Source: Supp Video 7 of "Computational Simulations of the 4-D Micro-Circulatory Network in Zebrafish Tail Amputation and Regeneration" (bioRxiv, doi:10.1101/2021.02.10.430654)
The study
The authors cut the tail of zebrafish embryos at 4 days post fertilization, about 100 µm from the distal end, and follow the tail microvessels and blood flow for 3 days. They combine imaging with computer simulation of flow and wall shear stress. The vessels considered are the dorsal aorta (DA), posterior cardinal vein (PCV), segmental vessels (SV) that branch from the DA or drain into the PCV, and the dorsal longitudinal anastomotic vessel (DLAV).

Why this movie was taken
It belongs to the daily imaging series and shows a live Tg(fli1:eGFP; Gata1:ds-red) fish at 3 days post amputation (printed "3 dpa", about 7 days post fertilization). It is a single greyscale panel of the dsRed channel: bright signal is labelled blood cells, mostly erythrocytes; vessel walls are not shown. The printed arrow is labelled "Tail Amputation". Blood cells were filmed on an inverted microscope with a CCD camera over multiple cardiac cycles; the methods mention 20 frames per second, but this file's playback timing is uncertain. No clock or scale bar is visible.

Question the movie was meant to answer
Where and in which directions do blood cells move in the tail, including near the amputation site, at this stage?

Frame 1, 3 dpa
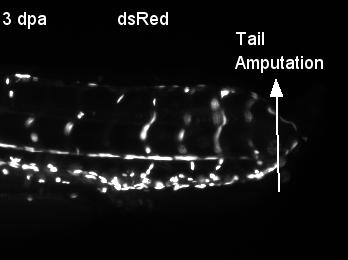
Blood in this zebrafish tail runs through a closed circuit, and the dsRed erythrocytes act as its flow tracers. In the normal larva, the heart drives blood tailward along the dorsal aorta (DA). Some returns through the posterior cardinal vein (PCV), while arterial segmental vessels (SVs) carry the rest up to the DLAV and venous SVs drain it down to the PCV. Amputation cuts the distal turn of this circuit, so the question is whether, three days later, cells again travel through the tail tip and by which routes.

Erythrocytes now occupy every level of the network. They form long streaks in the narrow DA, as expected of fast cells blurred during exposure, though cells in close file could look similar. The PCV region holds many distinct, rounder cells, suggesting slower flow; some may be lodged in the surrounding caudal hematopoietic tissue. SVs and the DLAV carry sparser cells, and short links below the DA probably mark venous SVs reaching the PCV.

DA signal thins toward the cut, yet faint, curved traces lie beyond the amputation line, so blood cells have entered vessels there, probably a regenerated loop. A single frame cannot show their direction, or whether that loop is continuous.

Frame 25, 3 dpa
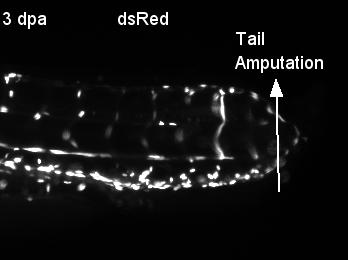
The heartbeat is driving this network in pulses. DA erythrocytes that began as long streaks slowed into separate rounded cells, then streaked again; this favours motion blur over close file, with the two phases probably systole and diastole. Distal PCV cells stay distinct, but their steps shorten by about half in the slow phase and lengthen again afterwards, so the pulse still reaches the venous return.

The SVs divide the work. In the distal SV nearest the cut that carries strong signal, cells step dorsally during the slow phase, then blur into one streak from DA to DLAV, so it is arterial. A more proximal SV empties ventrally past the DA toward the PCV, as a venous SV would. Some cells also creep headward at mid-height between SVs, probably in a parachordal vessel.

Beyond the cut, cells appear to pass from the DLAV side around the tip toward the PCV. The regenerated loop is thus probably perfused mainly through that arterial SV and the DLAV, though individual cells are hard to track there.

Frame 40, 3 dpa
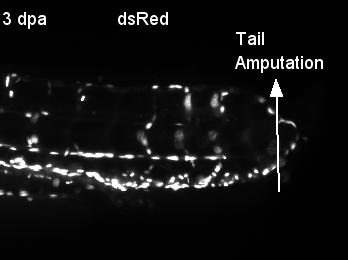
The arterial SV nearest the cut acts as a distributor. Its streak clears upward into the DLAV and bends tailward, then slower cells refill the vessel from below and climb again. From the DLAV, some erythrocytes continue tailward and others move headward.

The headward cells have ways down. Out-of-focus cells descend in more proximal SVs, so these are venous. The bright mid-height pair also creeps headward, turns into one such SV with a cell descending from the DLAV, and sinks toward the DA; this supports a parachordal vessel draining into a vein. A file of cells crosses from DA level to the PCV near the arterial SV, probably an overlapping venous SV's outlet, though a direct DA–PCV shunt remains possible.

Streaks and cells keep appearing round the tip, supporting a continuous DLAV-to-PCV loop. A few cells pass the arterial SV in the DA, so a minor direct contribution is possible. DA cells finally separate again, probably as diastole returns.

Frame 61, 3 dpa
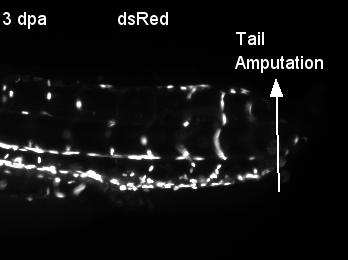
Another pulse passes through the network, and separate DA erythrocytes blur into long streaks. The arterial SV nearest the cut fills from DA to DLAV in the same phase, so it shares the DA's pulse.

Two venous SVs headward of it keep draining. In one, cells leave the DLAV, descend past mid-height and cross DA level toward the PCV; in the other, out-of-focus cells sink the same way and sharper cells emerge below. Beside the arterial SV, out-of-focus cells also sink above the persistent DA–PCV file, making a venous outlet, probably from the opposite body side, likelier than a shunt. At mid-height, one cell joins a venous SV while another appears to leave it headward, so the probable parachordal vessel may exchange cells with veins rather than only drain into them.

Cells turning tailward in the DLAV are followed by streaks past the cut, then around the tip to the PCV, strengthening the DLAV-fed loop. DA traffic beyond the arterial SV stays sparse.

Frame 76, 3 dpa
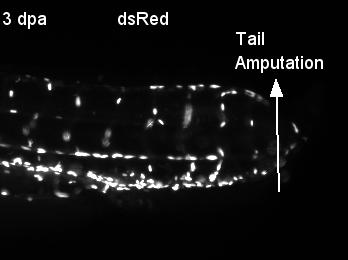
The network slides from a fast phase into a slow one, probably systole to diastole: long DA streaks resolve into separate erythrocytes, and cells in the bright arterial SV keep climbing at shorter steps.

Slower flow reveals more routes. Headward of that SV, the first SV drains slowly downward, and in the next a cell leaves the DLAV and descends. At that second position an out-of-focus cell rises from the DA, probably in an overlapping SV of the other body side. One SV further headward, a sharp cell climbs toward the DLAV, so the earlier reading of the proximal SVs as simply venous needs correcting: arterial and venous SVs are interspersed. A mid-height cell creeps headward from the first SV to the second, supporting a parachordal link.

Near the wound, one DLAV cell turns ventrally into an SV before the cut, while another crosses the amputation line and curves toward the tip. This is the clearest evidence yet that the DLAV feeds the regenerated loop.

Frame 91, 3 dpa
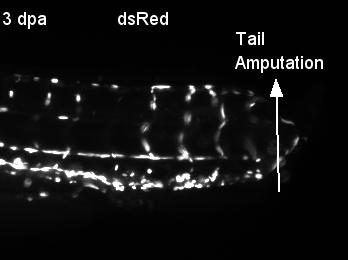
Another pulse accelerates the whole circuit, probably in systole: separate DA erythrocytes blur into streaks, and the arterial SV nearest the cut becomes one streak from DA to DLAV, partly clears and refills. PCV cells toward the head also elongate and merge, while distinct cells persist nearer the tail, so the venous return is pulsatile too.

The veins answer this inflow. The first two SVs headward of that arterial SV now carry files of cells from DLAV to DA level, and cells emerge below toward the PCV. The mid-height cell joins the second of these from its tailward side. The next SV headward clears upward, as an artery would, while one beyond it carries a cell steadily down to the DA.

DLAV cells also turn ventrally beside the bright arterial SV, revealing the probable entrance to the overlapping venous SV. Past the cut, successive streaks trace the DLAV side, the tip and the ventral return, so the regenerated loop appears continuous and takes up this pulse. A few cells still pass along the distal DA, and a tall out-of-focus streak then appears in the last SV before the cut, as fast arterial flow there would look.

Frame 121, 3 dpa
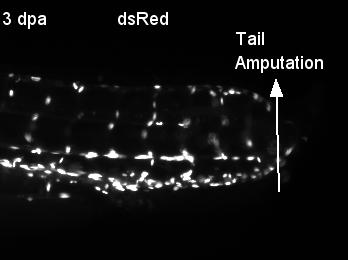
The heart completes roughly one more beat: DA erythrocytes slow into separate cells, blur into long streaks, then begin separating again. The brightly filled arterial SV near the cut follows, brightening into a streak during the surge and thinning as flow eases.

The two venous SVs headward of it empty in bursts, with cells crossing DA level and streaking toward the PCV. Between them, single cells repeatedly emerge at mid-height from the nearer vein, creep headward and merge into the next, while a pair beyond moves on toward a third SV. This strengthens the parachordal link, which probably runs on small pressure differences between veins. At that third position, sharp cells climb while out-of-focus cells sink, as expected if an artery and a vein overlap from opposite body sides.

The distal DA also finds an exit. A cell reaches the end of the DA, then an out-of-focus streak lies low in the last SV before the cut, then high in it near the DLAV. A fainter, faster artery therefore probably overlaps that SV; sharper cells at the same position sink slowly, as in a vein. Past the cut, the loop streaks during the surge, then shows discrete cells approaching from the DLAV and returning ventrally.

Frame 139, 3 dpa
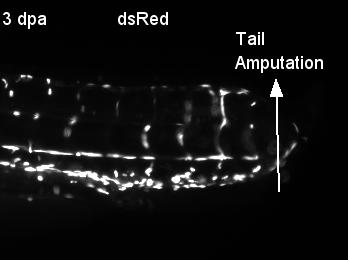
The tail passes from slow flow, probably diastole, into another surge. Separate DA erythrocytes blur into streaks, the brightly filled arterial SV near the cut fills from DA to DLAV, and PCV cells toward the head merge into streaks.

The venous SVs accelerate with it. In the fourth SV headward of that artery, two cells leave the DLAV, sink slowly, then take longer steps. They lose focus on the way down, so blur alone does not prove a vessel lies on the opposite body side, as I had suggested. At the third position sharp cells climb, yet one crosses slowly from DA level toward the PCV, supporting overlapping artery and vein. The parachordal pair creeps headward, enters the second SV and is swept down.

Beyond the cut, discrete cells rounding the tip become streaks. In the last SV before the cut, sharp cells sink past DA level to the PCV, so a vein drains there. An out-of-focus streak also rises in it, and a cell then runs tailward at mid-height from this SV to the cut, where it meets the loop. The distal DA thus probably supplies the loop through a second, shorter inlet.

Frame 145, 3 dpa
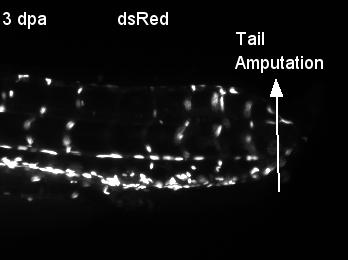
The pulse is fading, so the whole tail slows together: DA streaks shorten into gapped cells, and the column in the arterial SV nearest the cut breaks up, leaving a remnant near the DLAV.

The ebb makes the proximal SVs easier to sort. In the fifth SV headward of that artery, cells enter from the DA, climb through mid-height and near the DLAV in shrinking steps, so it is arterial. In the fourth, cells turn out of the DLAV and descend to DA level, confirming a vein. The third passes a dim cell up to the DLAV, while the second sends cells below the DA toward the PCV. A parachordal cell again leaves the first SV headward.

Past the cut, a cell follows the DLAV curve while short streaks cross at mid-height, suggesting a second inlet to the regenerated loop, perhaps from the last SV before the cut. That SV now holds a file of cells whose direction is unclear. Ventral return slows to discrete cells.

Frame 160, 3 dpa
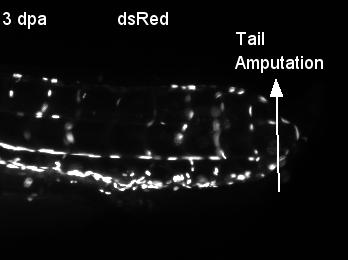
The tail passes through the low-flow trough, probably diastole, and enters another surge. DA erythrocytes stay separate, then streak first toward the head while still distinct near the cut, so the surge is just beginning or weaker distally.

At the brightly filled arterial SV near the cut, artery and vein now separate by direction. One sharp cell climbs from mid-height and turns tailward in the DLAV, while an out-of-focus cluster slowly sinks alongside; a column then refills the artery from the DA. The fifth SV's cells climb by tiny steps, so arterial flow slows without visibly reversing.

The last SV before the cut holds a vein: sharp cells turn out of the DLAV and sink toward DA level. Yet cells also leave this position at mid-height and run tailward to join the loop, so the fainter DA-fed artery overlapping that vein remains the likely source of a second inlet. Successive cells also follow the DLAV curve and round the tip, so the loop now draws on both routes.

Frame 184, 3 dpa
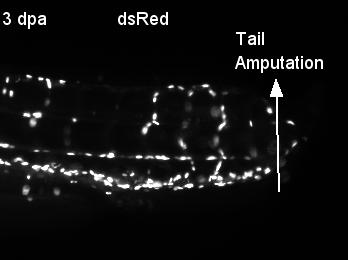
One surge peaks and fades: long DA streaks resolve into separate erythrocytes, while the arterial SV nearest the cut streaks, almost empties, then refills from the DA with distinct cells. Its output splits in the DLAV, with one group turning tailward at the peak and others later moving headward.

The second SV headward starts nearly empty. A headward DLAV train bypasses the first SV, turns down this vein and reaches mid-height as a file. There, a parachordal cell that had quickly crossed from the first SV slows almost to a stop, perhaps because the arriving column removes the small pressure difference driving it.

Beside the artery, an out-of-focus column appears to sink, cross DA level and continue into the brightening DA–PCV link. This strengthens the venous-outlet reading, although rising arterial cells overlap it.

Past the cut, streaks round the tip give way to a few discrete cells and the distal DLAV thins, so the regenerated loop's traffic falls as the surge ebbs.

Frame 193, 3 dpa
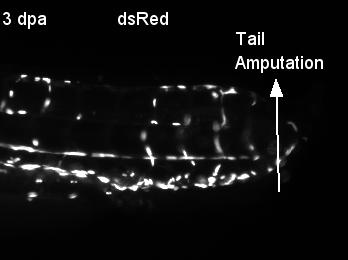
A new surge, probably systole, sweeps the tail. DA erythrocytes streak first toward the head, then farther distally, and PCV cells elongate and merge. The column in the arterial SV nearest the cut clears into the DLAV, where its leading cells turn tailward.

The second SV headward now drains its file past DA level, and the parachordal cell that had almost stopped enters it. Another cell then leaves the first SV and streaks headward behind it. This fits the idea that the arriving column had removed the pressure difference, although the surge alone could restart flow. Farther headward, a mid-height pair also speeds up headward while an out-of-focus venous cell sinks beside it and sharpens near the DA.

At the position where an artery and vein overlap, a sharp cell climbs only slightly despite the surge, so arterial SVs do not share it equally. Dim cells beside it sink to DA level, and a faint link to the PCV then appears, probably their outlet.

Past the cut, discrete cells round the tip and become streaks returning ventrally.

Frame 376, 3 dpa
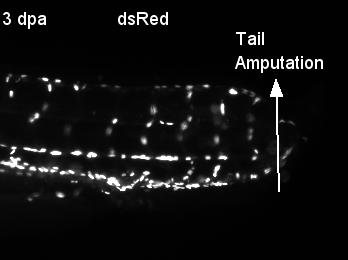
The heart drives between six and seven more beats through the tail, about 28 frames of the file apart, and the last surge fades at the end: DA streaks break into separate erythrocytes, and the brightly filled arterial SV near the cut goes from a full DA-to-DLAV column to a few isolated cells.

Venous return continues through every beat. The first two SVs headward of that artery and the fourth carry cells from the DLAV down past DA level. Parachordal cells cross from the first vein to the second about once per beat. They step fast in the surge and creep as it ebbs, and the last pair barely advances, so weakened flow alone could stall them.

Two cells continue headward past the second vein to the third position, then sink from mid-height past DA level. The parachordal vessel thus feeds the vein there, while sharp cells beside it climb in an artery.

Past the cut, cells keep rounding the tip. Blurred streaks repeatedly leave the last SV at mid-height and run tailward into the loop, so its second inlet stays in use.

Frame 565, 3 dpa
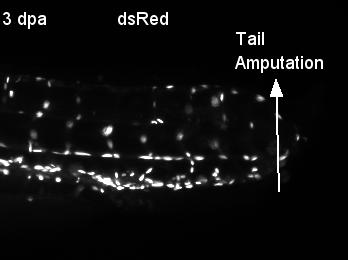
About seven more beats pass, and the last surge eases at the end: DA erythrocytes blur into long streaks, then separate, while headward PCV cells merge.

The first, second and fourth SVs headward of the brightly filled artery keep draining. In the first, a sharp cell stops below mid-height and stays for about two beats while out-of-focus cells sink past it. Two vessels therefore seem to overlap there, one with almost no net flow, although a cell caught at the vein's wall would look similar. Parachordal cells enter this stretch about three times every two beats; several stall just short of the second vein, and one slowly continues to the third position and sinks from there.

Past the cut, the loop's cell load swings several-fold over successive beats. It follows the load of the distal DLAV after about half a beat, so the arrival of cells, rather than the surge alone, sets how full it looks. In the last surge, a tall out-of-focus streak rises in the last SV before the cut, then an arch appears at its top. That arch probably marks where the fainter DA-fed artery joins the DLAV.

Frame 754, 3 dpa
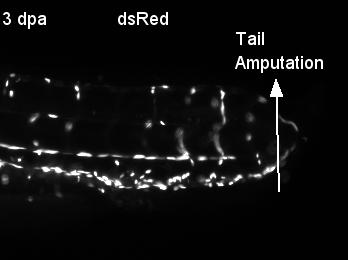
About seven more beats cross the tail; the last surge blurs DA cells into long streaks, then begins to ease. The brightly filled arterial SV refills, and at its top the column bends tailward into the DLAV.

The veins empty into the PCV. The fourth SV headward carries cells past DA level, and the first drains as an out-of-focus column that sharpens near the DA. The fifth keeps lifting cells to the DLAV. Mid-height cells between the fourth and fifth SVs move headward, so the parachordal route extends there in the same direction.

Near the end, the second inlet can be followed step by step. A cell reaches the end of the DA; an out-of-focus column rises in the last SV before the cut and branches at mid-height; a streak then runs tailward along this branch and into the loop. The curved trace beside it combines this artery's upper part with that branch. Soon afterward a continuous arc rounds the tip and a dense train occupies the distal PCV, so both inlets have probably filled the loop together. Sharp cells sinking in the last SV add venous drainage.

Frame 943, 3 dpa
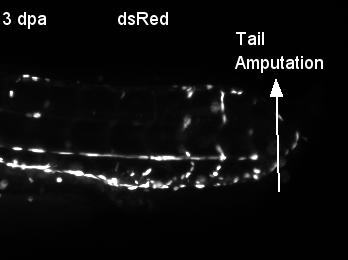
About seven beats pass. In the last, late-surge flow ebbs until DA erythrocytes separate, then a new surge blurs them into a nearly continuous streak, while headward PCV cells merge.

The first two SVs headward of the brightly filled artery are loaded unevenly by the DLAV. The second carries dense files, empties, carries one more file through DA level to the PCV and is nearly empty at the end; the first also thins, then refills. In the first, a sharp cell twice parks below mid-height for more than two beats while out-of-focus cells pass. The second of these then sinks to DA level. Drainage links stay visible while DA cells are separate, so drainage is not confined to the surge.

Parachordal cells cross repeatedly, and a few continue to the third position. In the last one to two beats the link from first to second vein looks empty, probably for want of cells.

Past the cut, the loop thins after the distal DLAV empties and again near the end. Its load follows the distal DLAV by about half a beat, so the loop refills only once new cells have travelled there.

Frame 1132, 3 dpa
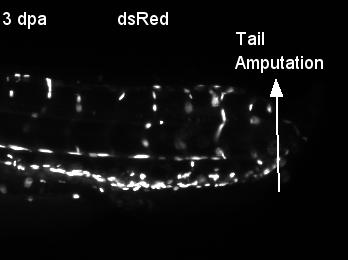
About seven more beats pass, ending in slow flow as a new surge approaches. In the last one, the DA-fed inlet fills the loop: while DA erythrocytes streak, a tall out-of-focus column rises in the last SV before the cut and bends tailward at mid-height, a curved trace marks its upper part, and an arc then fills the tip. As the DA breaks into separate cells, the tip thins to faint traces, although cells still return ventrally toward the PCV.

Parachordal cells reappear tailward of the second vein, so the earlier gap was a lack of cells rather than a closed link. Several continue headward to the third position and sink from mid-height to the PCV, which gives the vein there its clearest outlet so far, while sharp cells climb beside them.

The second SV, nearly empty at first, ends with a file of cells, and the first drains through a curved outlet. In the first, a sharp cell again parks below mid-height, this time for about three beats, while out-of-focus cells sink past. Recurrence at one spot suggests a narrow or nearly stagnant segment, although adhesion is also possible.

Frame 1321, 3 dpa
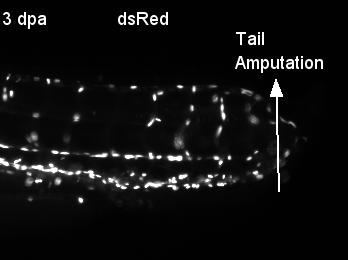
About seven beats pass; in the last, DA erythrocytes blur into long streaks and end as mostly separate cells. The brightly filled arterial SV near the cut streaks, thins to isolated cells, then refills.

The first SV headward of it shows its double nature. A sharp cell climbs from DA level to near the DLAV within about one beat, while an out-of-focus column keeps sinking past the DA to the PCV. A sparsely filled artery therefore overlaps this vein. Later another sharp cell parks below mid-height for about two beats, then sinks as the column passes. The second and fourth SVs also drain repeatedly, and parachordal cells join the second vein at several phases.

In the last SV before the cut, sharp cells sink in trains to the PCV, so its vein drains well. Fewer streaks leave this position at mid-height than in the previous interval, so the DA-fed inlet probably contributes less. Loop traffic thins late in the interval. In the final surge an arc rounds the tip and new DLAV cells approach as flow eases, as expected when supply reaches the loop after the pulse.

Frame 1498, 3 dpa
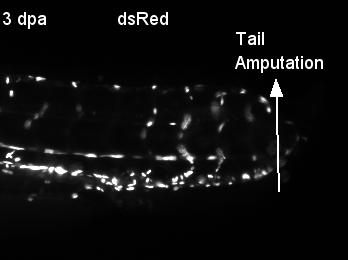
Between six and seven more beats pass, ending as a new surge begins; DA erythrocytes separate in each slow phase and finally streak, first toward the head.

The first two veins headward of the brightly filled artery are both well supplied. A dense out-of-focus column drains the first SV to the PCV through a curved outlet, and its DLAV end carries more signal than in any earlier stretch. Files also fill the second. At the first position, sharp cells rise slowly from mid-height toward the DLAV while the column sinks, again showing an overlapping artery with little flow. The parachordal link carries few cells now: about two join the second vein, and another leaves the first at the end. A cell that continued past the second vein sinks at the third position to the PCV, in slow flow as well as in surges.

Past the cut, loop traffic falls to a minimum mid-interval, then recovers in part. The vein in the last SV carries fewer cells than before. In the final slow phase DLAV cells gather tailward while the tip stays sparse, so the loop again waits for its cells to arrive.

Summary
The heart drives erythrocytes tailward in the DA. Arterial SVs lift some to the DLAV, and venous SVs return them to the PCV. About 54 beats pass, one per roughly 28 frames of the file. Each surge, probably systole, blurs DA cells into streaks; between surges the cells separate. PCV, SV and loop flow pulse with the DA.

The brightly filled SV near the cut is arterial and sends cells both headward and tailward in the DLAV. Its headward output drains mainly down the next two SVs: beyond the second, the DLAV carries almost no cells until the third. Farther headward, arteries and veins intermingle. A parachordal route at mid-height carries cells headward between SVs, and it feeds the vein at the third position. Each later interval holds six or seven beats, over which supply to single vessels rises and falls, but the network's layout does not visibly change.

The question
Largely answered for directions: tailward in the DA, up arterial SVs, both ways along the DLAV, down venous SVs, and headward in the parachordal route and PCV. Past the amputation line, cells round the tip to the PCV. This loop has two inlets. One is the DLAV, fed by the bright arterial SV. The other starts at the distal DA, rises through a faint, fast artery overlapping the last venous SV, and branches at mid-height toward the loop; its upper part makes the curved trace there. In tail-amputated larvae of the same transgenic line, other work also found a new DLAV–PCV loop (PMC8971683). Walls, clock, scale and an uncut control are missing, so speed and recovery cannot be judged.

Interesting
1. Parachordal cells cross headward, then often stall just short of the second vein. Crossings favour no beat phase, but steps are about twice as long in the surge as in the ebb. Small pressure differences between veins could drive this. Confidence: high for crossing and pulsatility, low for the cause. Test: image fli1:eGFP walls with high-speed tracking, and model the link.

2. The loop's flow pulses only about a tenth of a beat after the DA, yet its cell load is not tied to the beat. Cells leaving the bright arterial SV reach the distal DLAV after about a third of a beat and the loop about half a beat later. Late refilling therefore probably reflects transit and cell supply rather than a delayed pulse. Confidence: moderate to high. Test: plasma tracers and timed velocities in cut and uncut fish.

3. Cells stop at two places. One stays just below the DLAV beside the most headward SV throughout the movie while cells pass next to it, so it may lie outside that vessel. In the first SV, sharp cells repeatedly park at one spot for two beats or more while out-of-focus cells sink past; a sparsely perfused artery overlaps this vein. Confidence: high for the stops, low on cause. Test: confocal imaging of walls with thrombocyte and macrophage reporters.

